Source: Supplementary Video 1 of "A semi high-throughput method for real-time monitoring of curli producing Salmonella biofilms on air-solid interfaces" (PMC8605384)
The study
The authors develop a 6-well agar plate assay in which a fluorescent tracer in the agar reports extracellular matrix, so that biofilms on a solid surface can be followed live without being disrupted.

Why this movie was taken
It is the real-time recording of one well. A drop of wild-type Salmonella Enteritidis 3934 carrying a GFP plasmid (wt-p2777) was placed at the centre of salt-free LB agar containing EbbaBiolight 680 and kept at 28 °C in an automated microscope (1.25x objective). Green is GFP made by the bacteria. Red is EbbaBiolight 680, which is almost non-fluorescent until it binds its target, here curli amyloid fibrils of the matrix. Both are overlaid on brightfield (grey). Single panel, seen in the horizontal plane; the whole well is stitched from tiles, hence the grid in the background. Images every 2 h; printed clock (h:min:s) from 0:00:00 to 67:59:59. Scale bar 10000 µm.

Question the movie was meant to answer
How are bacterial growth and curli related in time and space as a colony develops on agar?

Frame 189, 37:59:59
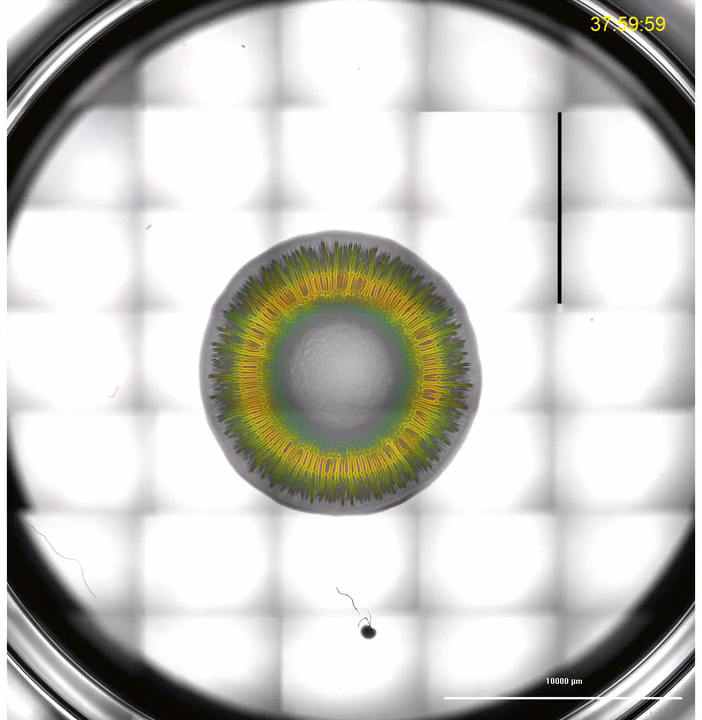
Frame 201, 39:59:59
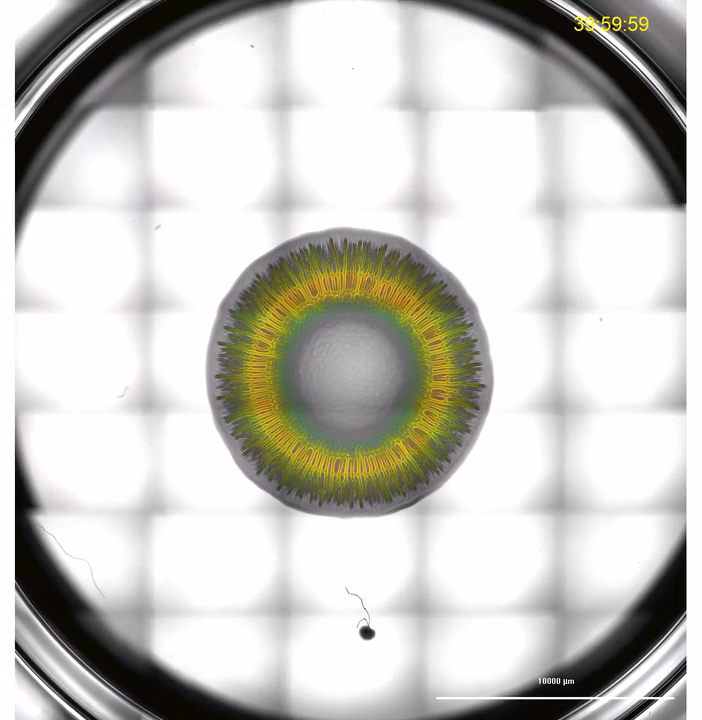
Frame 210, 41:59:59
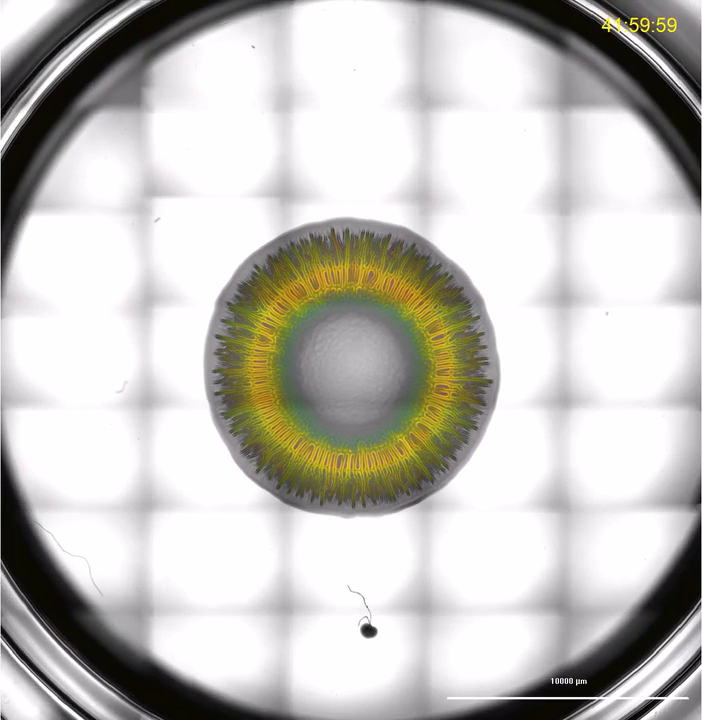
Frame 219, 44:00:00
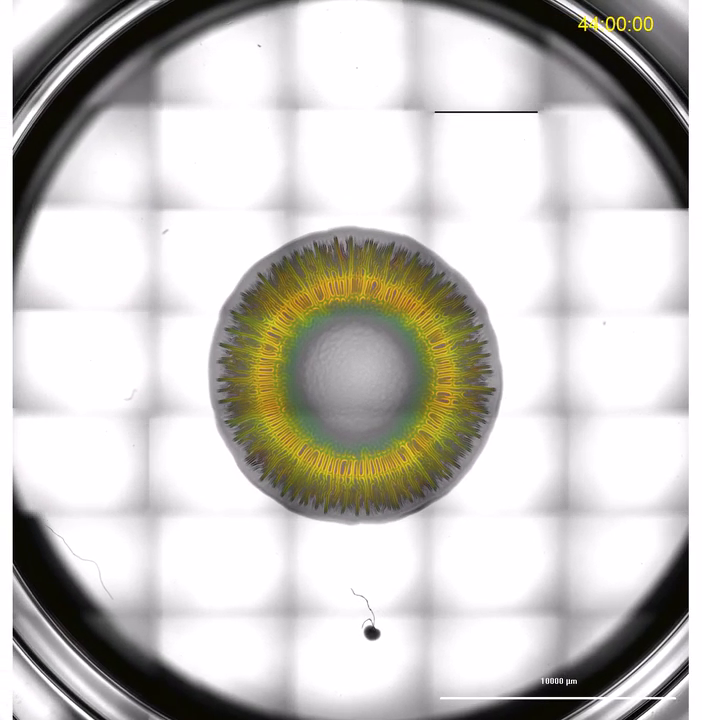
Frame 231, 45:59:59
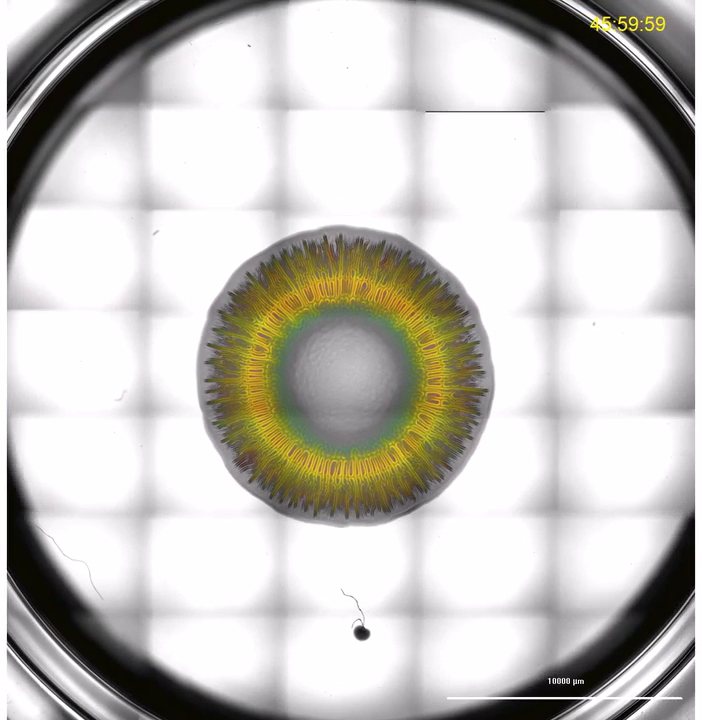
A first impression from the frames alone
A colony-wide change of state at about 40-54 h, on top of the local curli delay. Four changes cluster in time. EbbaBiolight in the first ring levels off. The whole outer fold zone, although its folds differ in age, turns from GFP-dominated to EbbaBiolight-dominated in every sector. The centre starts clearing and its GFP haze retreats. The front then slows from about 50 to 30-40 µm/h. A purely local age rule predicts a curli wave moving outward at a fixed lag, which fits first detection but not so well the broad, simultaneous later rise. Inference: a global cue, such as well-wide nutrient exhaustion, drying or redox change, may amplify curli in cells already primed locally. A threshold effect, rising gain across the outer zone, or slow tracer supply could imitate this.

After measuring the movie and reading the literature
Curli follows local age, not a colony-wide switch
In this one Salmonella colony the outer zone seems to turn from green to red all at once at about 42 hours, but each outer ring builds up curli on nearly the same schedule after the colony edge passes, and the apparent switch arises because the green signal is weaker in each ring further out.

The first reader saw changes cluster at 40-54 h and proposed a colony-wide cue that boosts curli on top of a local delay. The colour change is real; a boost to curli is not seen. Everything here comes from one colony and a processed overlay. The decisive experiments (replicate wells, raw channels, staggered inoculation) could not be run, so causes are untested.

The movie contains 35 images, aligned on first-ring folds, with 42 h dropped because the mosaic jumps. The Ebba/GFP ratio reaches 1 at 41.5-44.3 h at ten radii whose front passage spans almost 18 h, and follows the clock better than age in 8 of 8 sectors. To the eye this is a synchronous conversion.

Separating the channels changes the picture. Ebba moves outward parallel to the front: at 14 of 14 radii it reaches a fixed level 11.4-13.3 h after the front passes. In 8 of 8 sectors age beats clock time. Tissue next to the first ring is an exception, rising sooner and higher. A good age fit alone proves little, since a simulated 1.3-fold step fits nearly as well. Direction decides: such a step shortens outer lags and raises the clock gain, whereas the measured gain rises in 0 of 8 sectors and falls to 0.50-0.81 of its earlier value after 60 h.

GFP has a common age shape, but its height falls about fourfold outward. Combining the two age curves, without a clock term, reproduces the crossing near 42 h; equal GFP at all radii destroys it. Older tissue has had longer to make curli; younger tissue has less GFP to outshine. The offsets cancel.

The companion changes share no onset. The first ring levels off gradually over about 32-44 h; the centre brightens from about 30 h; the front decelerates smoothly from 71 to 24 um/h. Only the retreat of faint green at the inner border, from about 44-48 h, fits the window. A slow well-wide decline could explain the deceleration and the late loss of gain, but clock time and radius cannot be separated in one colony.

The paper states the local rule in words and that GFP dims outward; its regional traces plateau at different times. Curli-negative mutants also look dimmer outward. The same assay in E. coli shows staggered regional kinetics, and matrix builds up behind the rim in E. coli macrocolonies. What remains is a number, a lag of about 12.5 h to one fixed level, and a caution about reading synchrony from a two-colour ratio.

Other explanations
(a) Global cue that amplifies curli at 40-54 h. For: ratio follows the clock in 8/8 sectors; haze retreat falls in the window. Against: Ebba gain rises in 0/8 sectors; lags do not shorten; 1.3x control detectable. About 5%. 
(b) Gradual well-wide decline (nutrients, oxygen, drying). For: smooth front slowing; late Ebba gain 0.50-0.81 in 8/8 sectors; for rates, age x clock gain fits slightly better than age x radius (Ebba 0.979 v 0.968; GFP 0.982 v 0.973). Against: not separable from radius in one colony; authors saw no desiccation in 4 days. About 50% as a background to the main explanation; it damps curli late and has no onset at 40-54 h. 
(c) Display or stitching artefact as sole cause. For: visible kink at 42 h; the overlay hides weak signal (centre green in gr6 A, grey in the movie), and hidden offsets could exaggerate the outward fall in GFP. Against: persists with 42 h removed. About 6%. 
(d) Slow tracer supply. Against: similar lag and similar fold brightness plateau at early and late radii; authors noted no differential diffusion. It could contribute to the late fall in gain. About 5%. 
(e) GFP-negative sectors as main cause of the outward dimming. For: red-only patches, reported in the paper. Against: at 68 h the whole GFP distribution shifts (median 68, 40, 31 at r=120, 135, 145). About 25%. 
(b) and (e) are parts of, not alternatives to, the main explanation.

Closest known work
Nearest: PMC8605384 (source, opened): already states that curli follows growth locally in every region and that GFP dims outward. Left as new here: only the numbers (lag to a fixed level about 12.5 h at 14 radii; synchronous ratio explained by two offsets). 
PMC11305213 (opened): same assay, uropathogenic E. coli at 37 C, four ROI time courses in one colony plus two repeats; staggered regional kinetics, intermediate plateau about 36 h, late outer zone poor in curli. No age alignment; its second rise at 16 h is at one boundary, not colony-wide. 
PMC6119863 (opened in passages): E. coli macrocolony, matrix begins behind the outer rim and thickens in older regions; end-point sections. 
PMC12106844 (opened in passages): E. coli radius grows linearly to 50 h; here the front decelerates. 
PMC7023499 (opened in passages): B. subtilis core GFP peaks at about 48 h then falls, like the haze; no matrix timing. 
PMC8009408, PMC9486643: seen in search only, not opened.

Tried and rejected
Phase correlation locked onto the tile grid in early frames; replaced by fold-annulus registration. Front speed from mask area was disturbed by the 42 h jump; replaced. A script failed on import. Clock model for Ebba rejected. Single break in front speed rejected. R2 of the age fit rejected as sole evidence, because simulated steps fit almost as well. Sector lags using the colony-mean front ranged from 8.7 to 15.7 h because the colony is off-centre; repeated with each sector's own front, sector means are 12.2-14.1 h. Limits: 8-bit compressed overlay, ratio without absolute meaning, one colony.

